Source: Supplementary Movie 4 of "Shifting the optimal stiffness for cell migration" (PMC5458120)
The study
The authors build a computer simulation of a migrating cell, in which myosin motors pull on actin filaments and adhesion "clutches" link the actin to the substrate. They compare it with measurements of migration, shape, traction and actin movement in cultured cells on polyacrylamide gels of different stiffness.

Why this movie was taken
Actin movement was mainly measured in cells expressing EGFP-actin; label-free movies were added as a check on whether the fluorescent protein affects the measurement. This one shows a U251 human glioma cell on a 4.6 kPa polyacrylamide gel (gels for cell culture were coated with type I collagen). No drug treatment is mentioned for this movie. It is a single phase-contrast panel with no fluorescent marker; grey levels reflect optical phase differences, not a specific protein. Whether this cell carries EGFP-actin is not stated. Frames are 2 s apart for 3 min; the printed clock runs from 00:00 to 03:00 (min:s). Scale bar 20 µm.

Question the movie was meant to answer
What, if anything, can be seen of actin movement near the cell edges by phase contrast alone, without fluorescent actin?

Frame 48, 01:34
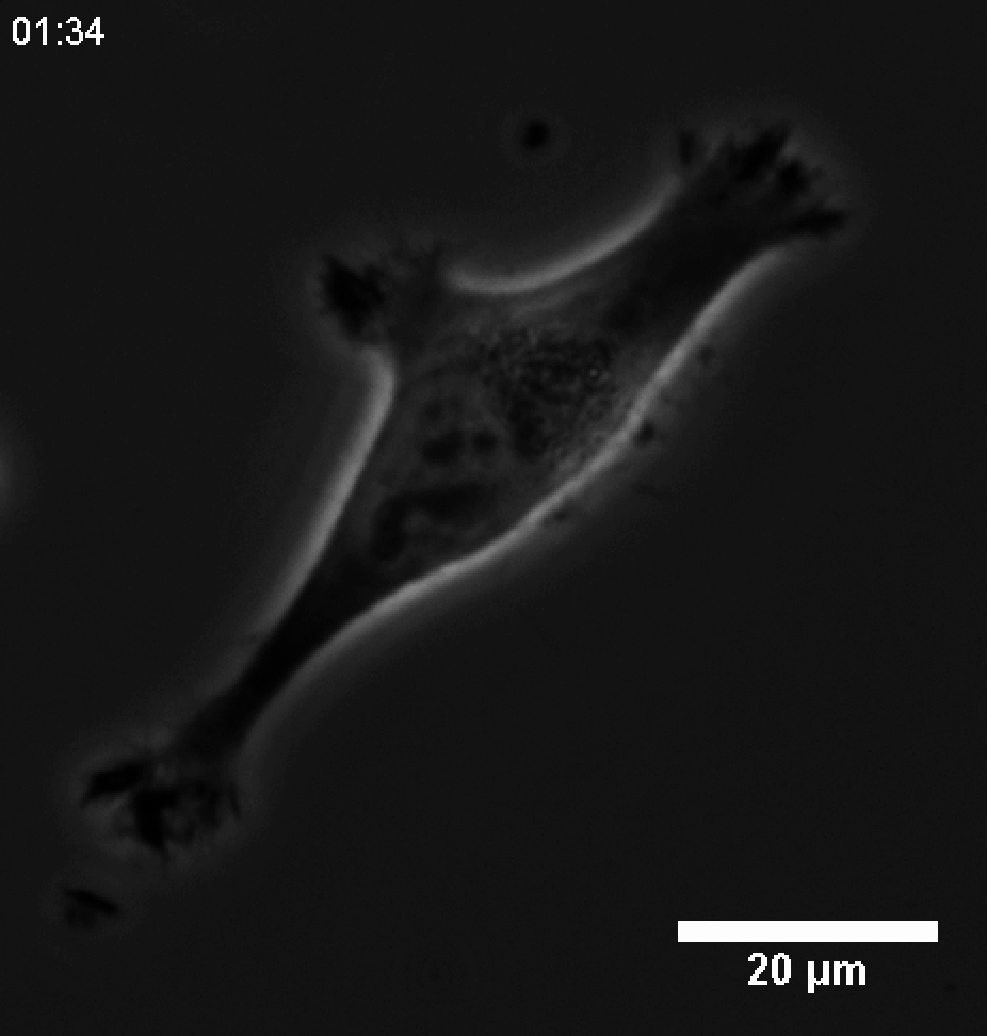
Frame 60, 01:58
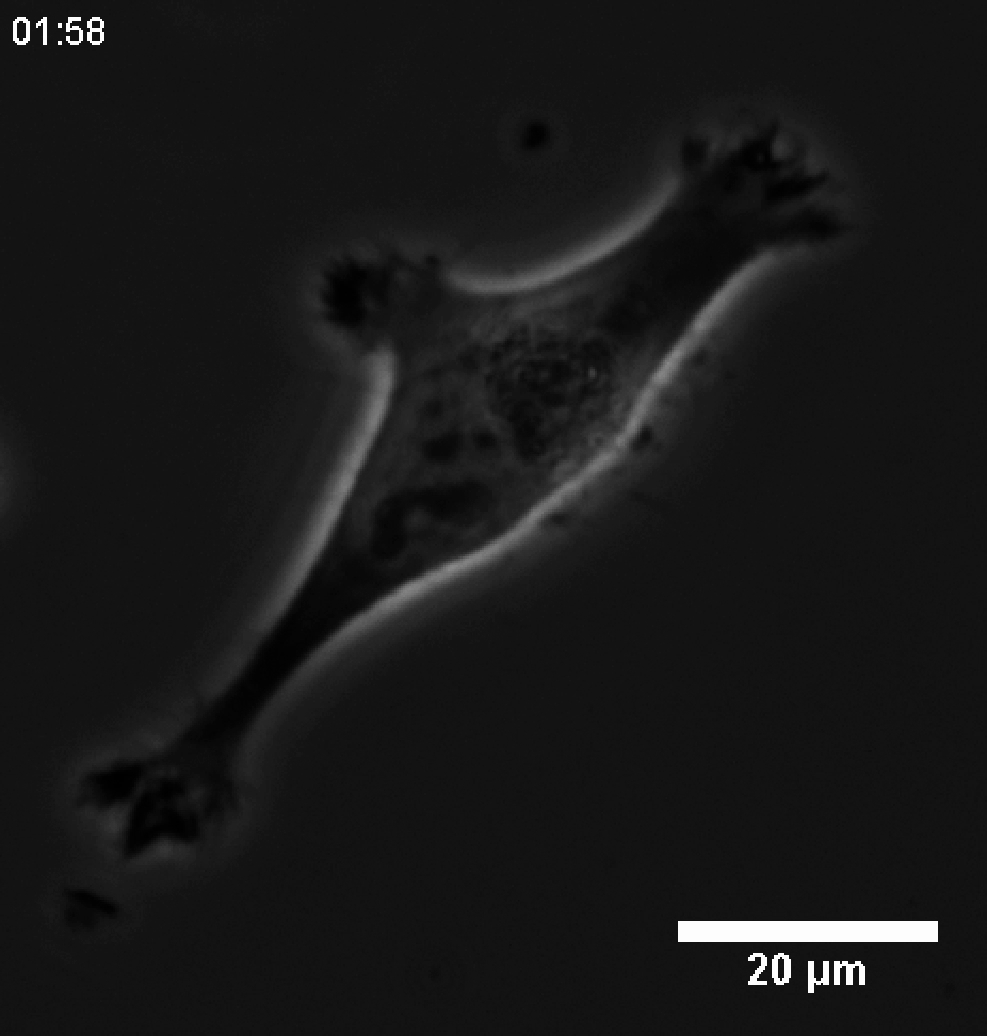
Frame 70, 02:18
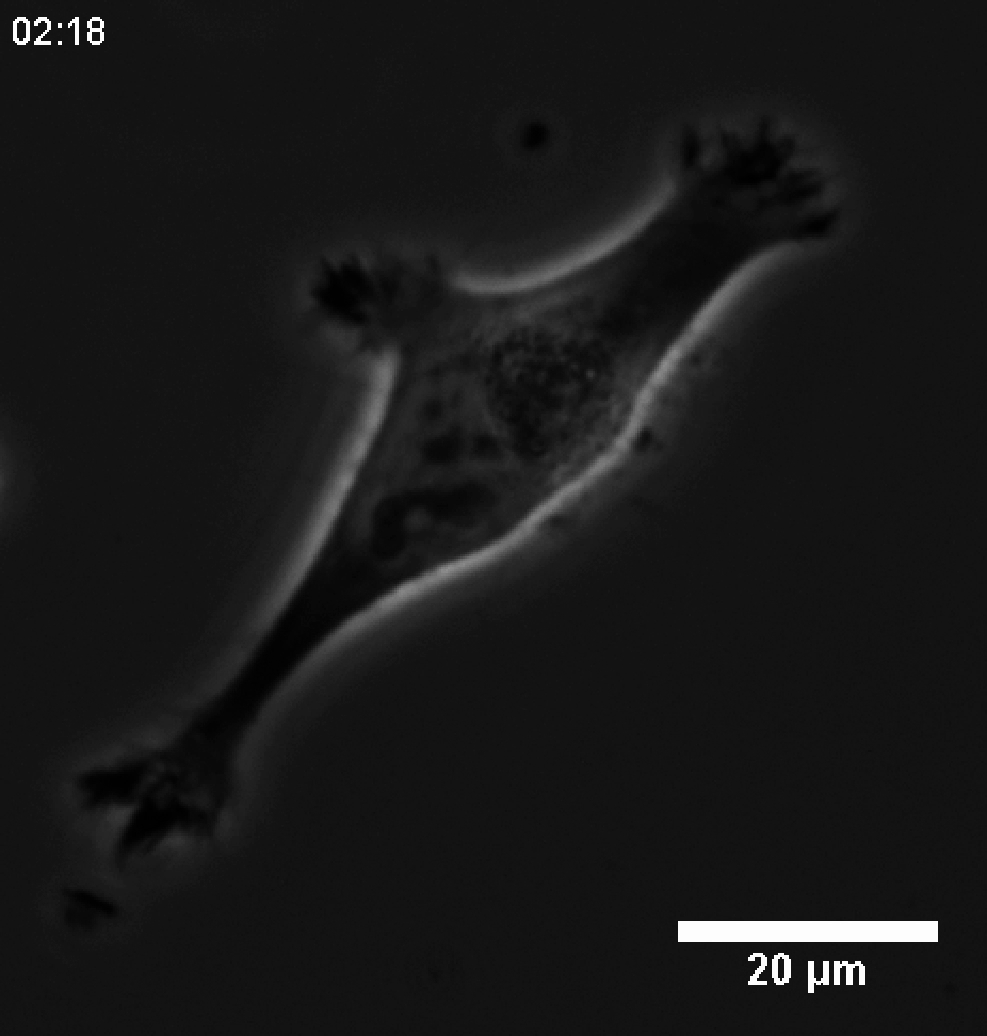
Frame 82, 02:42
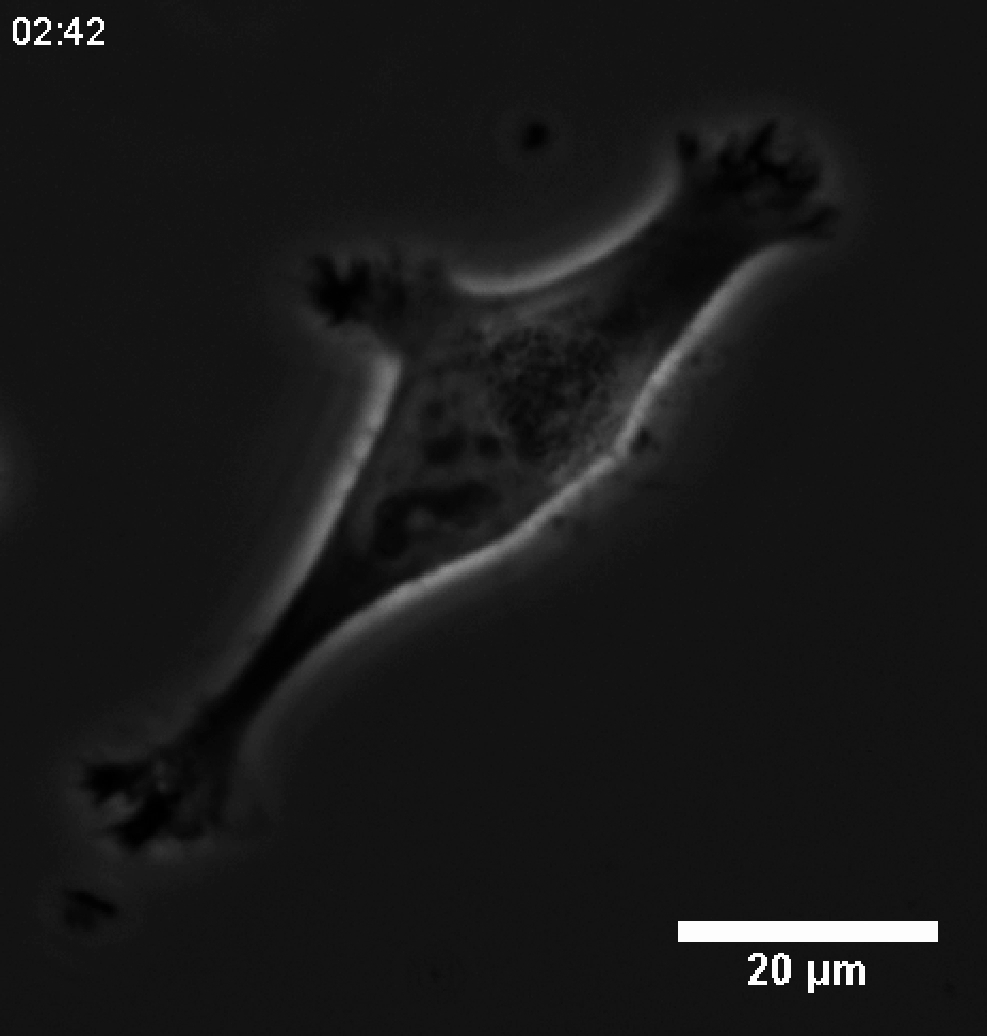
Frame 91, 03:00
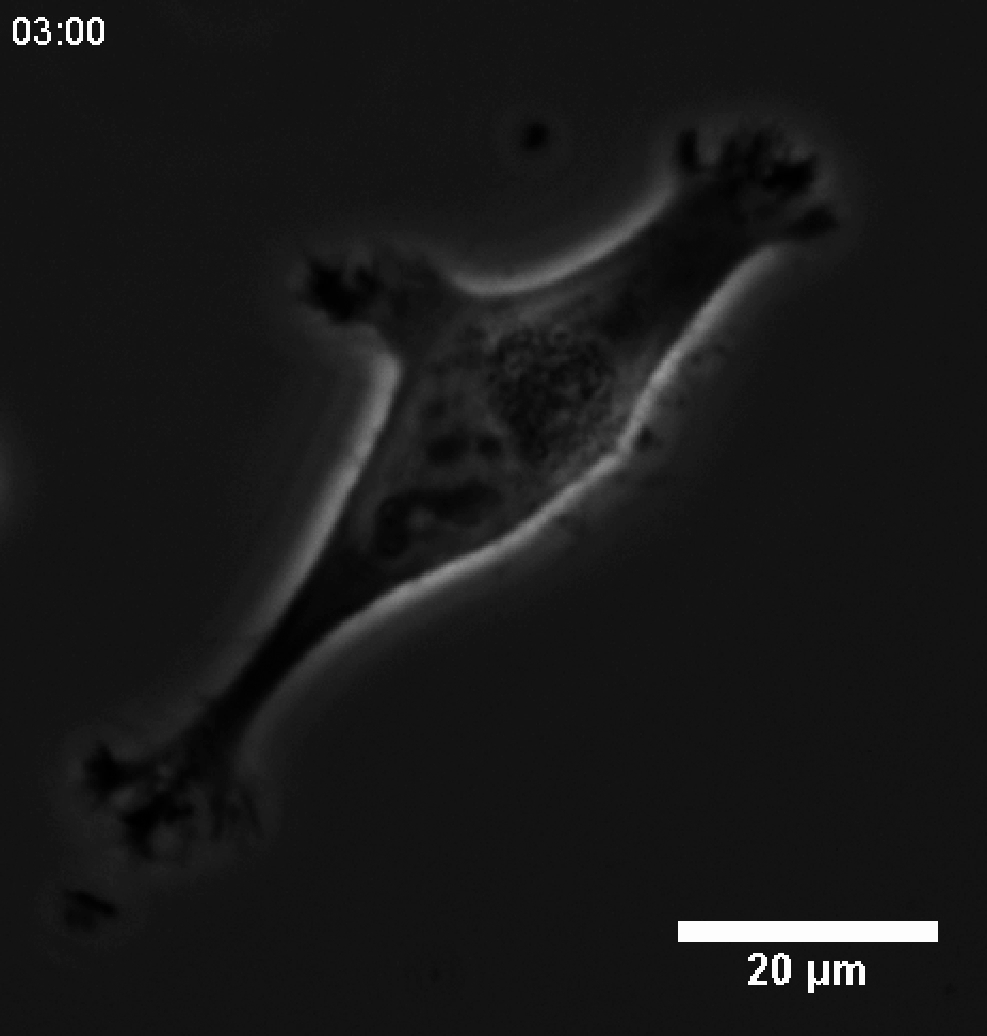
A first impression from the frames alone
A taut margin becomes pinned at one point and turns angular. Seen: this margin is a smooth curve for most of the movie. From about frame 60 it bends into a corner beside a dark spot that was there from frame 1. By frames 70-91 the corner is sharp, with a small knot at its vertex. The notes give a point about 0.5 µm out and neighbouring stretches drawn in by 0.3-0.6 µm. Known: a contractile edge between fixed points curves inward, so a new corner implies a new holding point. Inference: the receding edge meets an old adhesion or retraction attachment and is caught on it, dividing one arc into two. If so, the change shows an attachment coming under load as it happens, away from the three ruffling ends that the notes treat as the only anchors. Organelles pushing outward could explain the point but not the inward movement on both sides.

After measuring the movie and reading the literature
Cell edge bulges outward into a corner
In the last third of this movie of one glioma cell, one side of the cell does turn into a sharper corner, but the corner forms because that stretch of edge moves outward by about half a micrometre, not because a retreating edge is caught on a fixed point.

What cannot be tested comes first: this cell has no adhesion marker and no traction map, so no claim about load at any point can be checked. All that follows is one event in one cell.

The flank opposite the side protrusion does become angular late in the movie. After removing stage drift with two debris specks, the bend at one point rises from 16-18° in frames 34-52 to 25-28° after frame 67, against about 0.5° of noise. It was not a new corner on a smooth curve: a bend of 19-24° already sat there in the first 22 frames, while focus was changing.

The first reader proposed that a receding, taut edge catches on an old attachment at the dark spot. The vertex should then stay put while both neighbours move in. Instead, between frames 31-40 and 81-90 the vertex moves out by 0.50-0.55 µm, whether one follows the inner flank, crest or outer flank of the bright halo. The adjoining lower side moves out by about 0.4 µm and the near upper side stays within 0.05 µm. Some inward movement exists farther off: up to 0.19 µm at 9-13 µm on the upper side, and up to 0.31 µm at 17-21 µm on the lower side. It is gradual and does not mark the corner's onset. The spot sits 1.4-2 µm along from the vertex, shifts by about half a micrometre, and its frame-by-frame movements are unrelated to the vertex.

What drives the outward movement is not settled. Cell contents behind the advancing stretch also move out, and at 5.5 µm depth interior and edge movement correlate along the margin (r 0.67, 12 positions). At 3 µm depth they do not (r 0.33), and the edge starts before the interior follows, which counts against a simple push. A small side protrusion or an outward pull is about as likely. In the one other movie that could be tested, an EGFP-actin cell, a body-margin point forms at an actin patch, but that is an analogue in one cell.

The paper uses this movie only to show actin flow at the edges, and its figures and supplement pages examined do not plot margin corners. Inward arcs between adhesions and loaded filopodia adhesions are well described. What remains is a real, ordinary, sub-micrometre change of outline, not evidence of an attachment coming under load.

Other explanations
1. Receding edge caught on a fixed attachment (first reader), about 7%. Predicts a still vertex and both neighbours moving in. In the 1 event, the vertex moves out 0.5 µm, one neighbour moves out, the other is still. In its favour: the upper side 9-13 µm away moves in by up to 0.19 µm and becomes about 4-5° more concave, and the lower far stretch moves in. 
2. Attached fibre at the dark spot pulling the edge out (a part of B), about 12%. For: the spot is phase-dark like the ruffling ends, and thin dark streaks come and go outside this margin; the spot's smoothed shift precedes the vertex by about 8-16 frames (r 0.44-0.50 over 51 frames, few independent points). Against: spot beside, not at, the vertex; at zero lag r -0.59; no frame-by-frame link (detrended r 0.09 and -0.14). 
3. Optical or codec artefact as the main cause, about 10%. For: slow brightening, focus change in frames 1-30, codec refresh at frames 25, 49, 73. Against: vertex does not step at those frames; three edge criteria agree; debris contrast changes only 6.6 to 6.2 in the second half. A local change in cell height that shifts the halo is not excluded. 
4. Whole cell swinging sideways, small: the opposite margin moves -0.18 to 0 µm after frame 57, the other way. 
Timing: a piecewise fit starts the movement near frame 45, faster after 57.

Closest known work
Nearest opened: PMC8391736: cell contours form inward circular arcs between adhesion sites, set by line and surface tension. Same: the principle the first reader invoked. Differs: there the ends are adhesions and arcs curve in; here a convex margin moves out. 
PMC4167701 (opened): filopodia adhesions on glass and soft gel connect to edge-parallel stress fibres. Same: how an edge attachment may come under load. Differs: spreading fibroblasts with labelled integrin; no adhesion is identified here. 
PMC2910478 (opened): side-moving filopodia link protrusion and contraction at a lamellipodium, not a body flank. 
PMC4217708 (abstract only): lateral filopodia from the cell body of stem cells on porous silicon. 
PMC5980085 (abstract only): outline extension and contraction of cells crawling on gels; whole-cell modes. 
Left as new: only the numbers for one sub-micrometre outline change in one cell; no new principle.

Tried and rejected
First ridge trace without drift correction exaggerated the outward movement; redone. A short-arm angle gave negative values at a visible bend; longer arms used. Template tracking of the spot disagreed by 1-4 px with its darkest point because the spot changes shape, so only its rough shift is used. A kymograph brightness step near frame 25 coincides with a codec refresh. Raw spot-vertex correlations (0.65-0.67) vanished after detrending. A high rank correlation of one interior dot with the vertex (0.85) was set aside because both series drift. My first idea, that contents push the edge out, was lowered after a check showed the edge moving first. In the EGFP movie bleaching (mean green 12.4 to 10.8) would pull a fixed-threshold edge inward, so it does not explain the outward point.

